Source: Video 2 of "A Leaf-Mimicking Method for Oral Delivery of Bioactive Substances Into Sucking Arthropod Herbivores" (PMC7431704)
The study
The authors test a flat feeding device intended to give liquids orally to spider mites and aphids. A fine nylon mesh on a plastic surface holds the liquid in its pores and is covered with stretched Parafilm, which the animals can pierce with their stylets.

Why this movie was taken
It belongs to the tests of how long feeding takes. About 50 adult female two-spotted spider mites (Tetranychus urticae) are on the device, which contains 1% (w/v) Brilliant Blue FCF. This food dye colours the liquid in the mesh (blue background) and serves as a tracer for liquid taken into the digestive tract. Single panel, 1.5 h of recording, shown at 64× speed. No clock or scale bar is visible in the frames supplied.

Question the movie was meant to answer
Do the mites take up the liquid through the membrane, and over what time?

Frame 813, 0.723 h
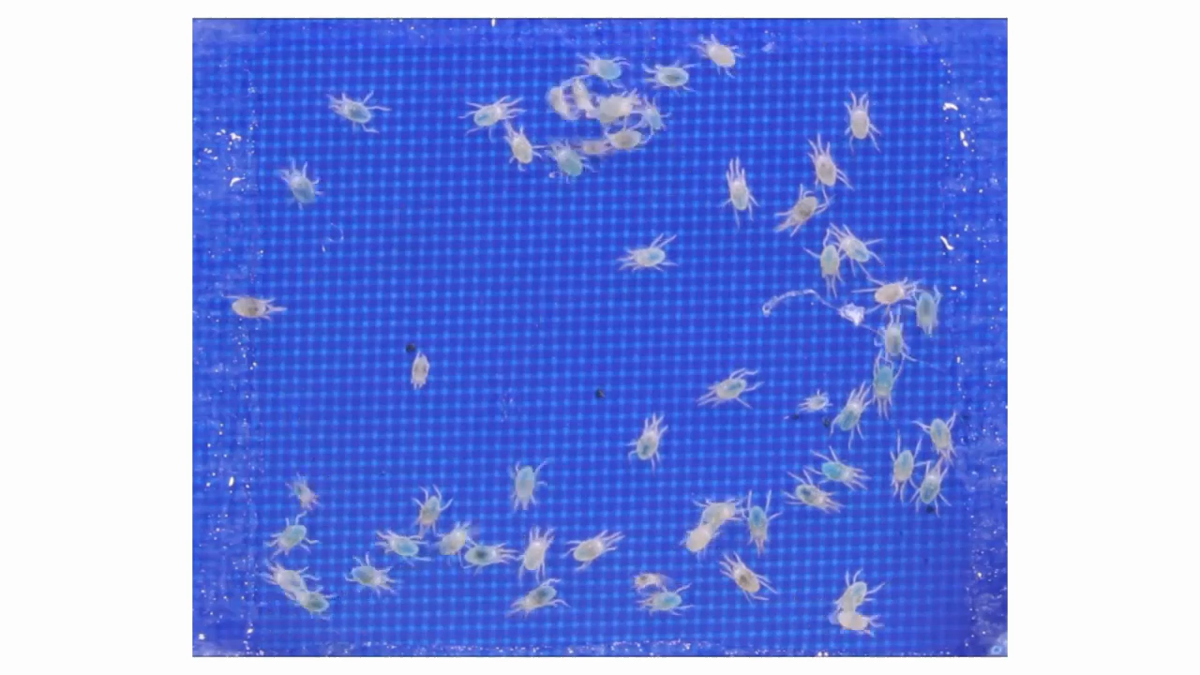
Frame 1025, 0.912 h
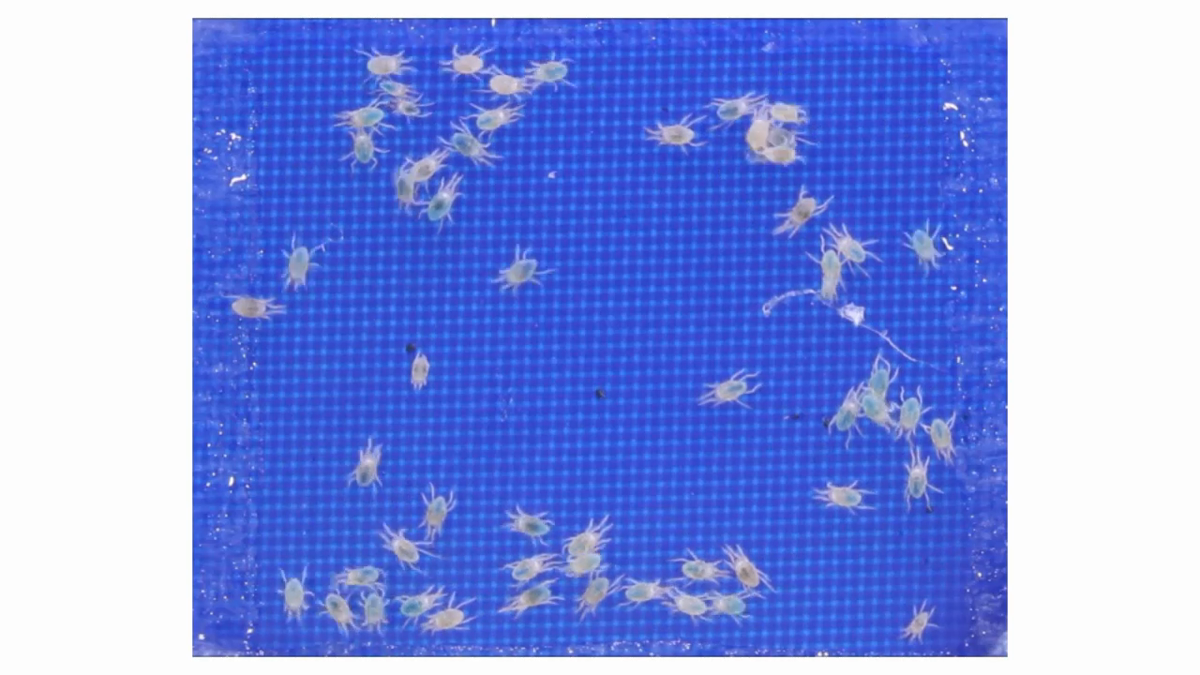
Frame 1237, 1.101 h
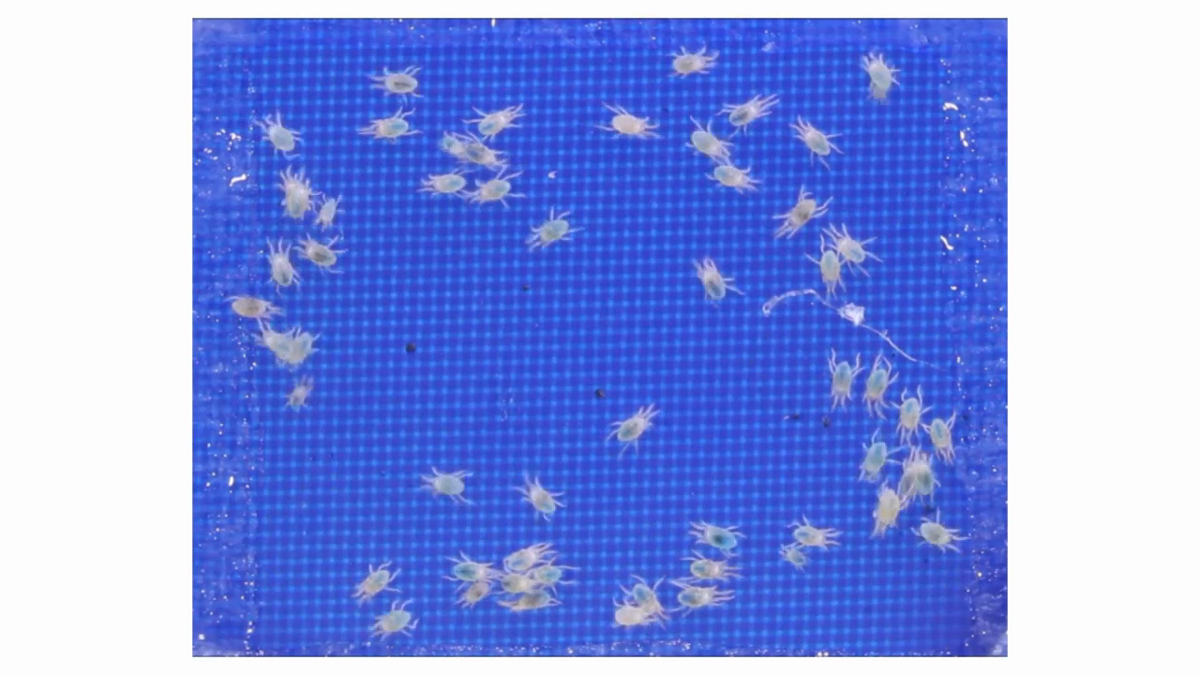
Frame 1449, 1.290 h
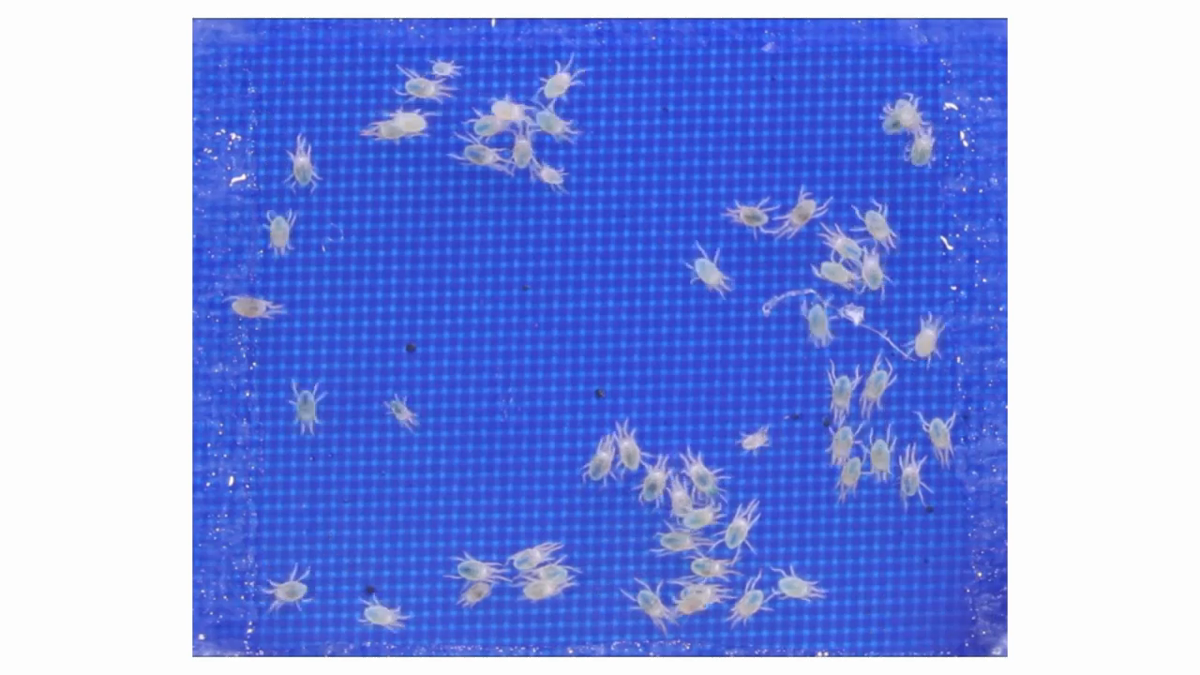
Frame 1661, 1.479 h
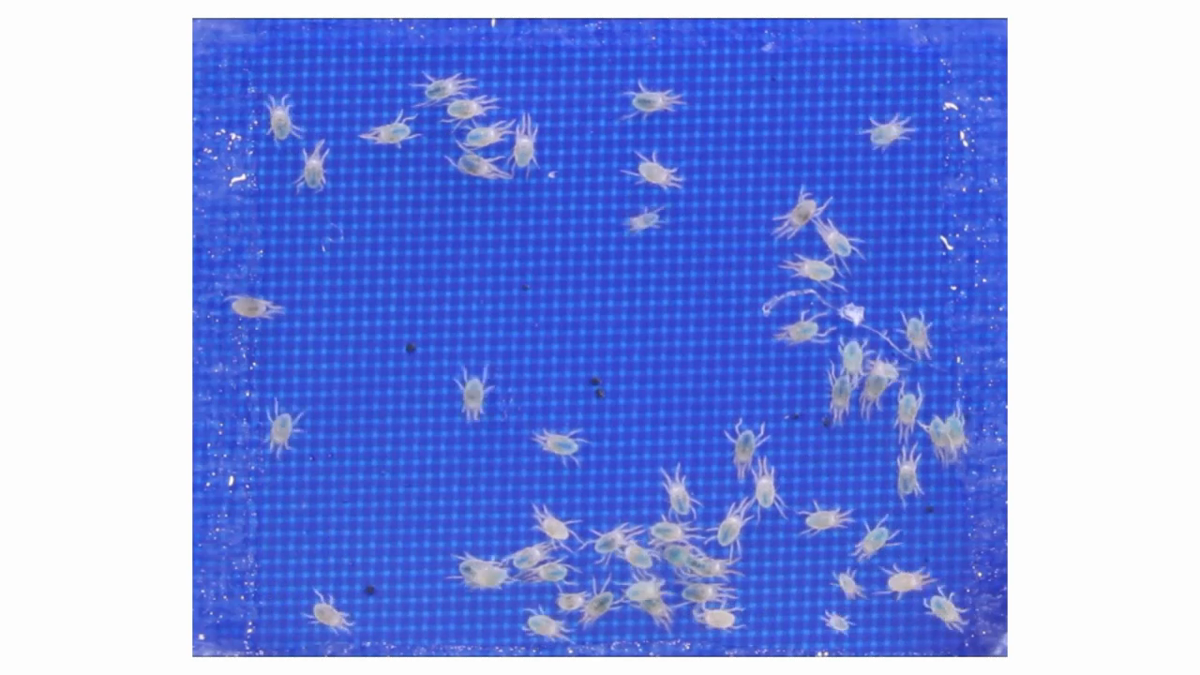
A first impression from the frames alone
Swallowed dye changes from a whole-back tint to a narrow midline streak. Seen: early carriers are tinted across most of the back, while after about 0.9 h most carry a midline streak on a pale back, and one female shows the shift without leaving her place. Established: this dye can enter the posterior midgut, which lies along the back between the caeca (PMC6142783). Inference: the caeca clear into the posterior midgut while intake slows, so the movie may hold a per-animal gut-transit record. Tint therefore reports filling minus clearance and is not a simple feeding score.

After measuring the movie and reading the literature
Swallowed blue dye shrinks to a midline stripe
Spider mites that drink blue liquid first turn blue across the hind body within a few minutes, and in many that then sit still the sides fade, on each mite's own timetable, leaving a stripe down the middle.

Three tests that the mechanism needs could not be run: no sections identify the gut compartment, no mite was moved to undyed liquid, and stylets are not resolved. What follows is a record of visible colour in one movie.

Drinking mites colour across most of the hind body within about 0.6-3.2 minutes in 12 timed runs. Later the flanks often fade, leaving a midline stripe. Among 44 dyed stationary stretches of at least 8 minutes, the flank share fell in 27 and rose in 6; flank tint itself fell in 21 and rose in 5. The bluest change most: 12 of 15 lose flank tint, against 5 of 15 of the faintest. In seven females the flank time constant is about 4-11 minutes. The first reader's female shows it by eye and by measurement. Streaked carriers become a majority only from about 1.15 h, not 0.9 h.

Image drift does not explain this: undyed mites drift slightly the other way, and neighbours are at different stages at one moment. Nor does mere paleness: at equal midline tint, filling mites are broader than all dyed settled stretches in every bin, for example 0.72 versus 0.46 with 7 and 19 runs. Some bins hold only four filling runs.

Three results go against a neat story. Only 1 of 13 filling runs also shows clearing without a break, and partially, so the cycle is assembled from separate stretches. One female, H, reverses late. And if flank dye simply moved inward, the midline should darken: of 21 flank-losing stretches it fell in 12, held in 8 and rose in 1. Excretion or optical saturation may contribute; neither was tested, and blue liquid on blue would be invisible.

The stripe's identity is largely known. The source paper shows dye concentrated in the posterior midgut at 24 hours and attributes it to filtering, after an anatomical study with small dyes. What remains new is the order and speed, not the principle. My search found no such time course, but it was limited.

For scoring, depth of blue is an unreliable measure of intake here: strongly blue outlines drop from 23% to 2-4% while those carrying dye stay near 85%. A yes/no score is less affected, since the stripe persists to the end of this movie. Filming freshly fed females on undyed liquid would separate transfer from loss.

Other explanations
1. Camera or colour drift: 0.02. Against: undyed objects steady, timing staggered.

2. Less dye leaves only the core visible: 0.1 as full account. Against: filling mites are broader at every matched tint without selecting drainers. For: few filling mites in the low bins (4 and 4), and no difference there in the selected version.

3. Posture or shape: 0.05. Against: minor axis 20-22 px throughout in C, D, K.

4. Flanks become opaque and hide dye: 0.1 as main cause. Against: in C and D flank red rises while blue and green change little. Scattering is not excluded.

5. Dye concentrates in a narrow tube and the reading saturates or blurs: 0.35 as contributor. For: 12 of 21 flank-losing stretches also lose midline tint, and 8 hold it. Untested.

6. Dye lost in liquid or pellets: 0.5 as contributor. A few dark pellets appear; blue liquid on blue could not be seen. Untested.

7. Haemolymph leakage or chemical fading of dye: 0.1. The front body stays pale in the maps; fading is untested.

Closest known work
NEAREST: PMC7431704 (source, opened). Same dye, streak and filtering explanation, from 24 h stills. Left as new: only the minutes-scale order of broad filling, flank loss and midline residue.

PMC6142783 (opened): small dyes including erioglaucine enter the posterior midgut, dextrans of 4 kDa and above and beads stay in the caeca, liquid excretion described as frequent; feeding for 24 h, no time course in passages read.

PMC7644771 (opened): blue dye in posterior midgut used to select fed mites after 24 h soaking.

PMC9427735 (opened): free fluorescein-12-UTP exclusively in posterior midgut at 24 h.

PMC5501582 (opened): gut dye at 24-48 h; 60% visibly blue though all carried fluorescent tracer, so tint was already known to vary.

Five searches found no time-resolved record. McEnroe 1961b, on water loss, was not read.

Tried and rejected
A first body mask missed strongly dyed tissue and was replaced. A fill/drain test that chose drainers by falling flanks was repeated without that choice. An earlier claim that the midline fades in most settled females was dropped: it falls in 15 of 44 and rises in 11, and among flank-losing stretches falls in 12 of 21. Following one mite from first colour through full clearing mostly failed (1 of 13, partial), because mites move and clump. Fits did not constrain D, flank of M or midline of I, and B and E had little to clear. Dark pellets do not account for the dye. Movies 3 and 4 gave no control. Dye mass and transit time were not estimated: the index is not linear in mass.

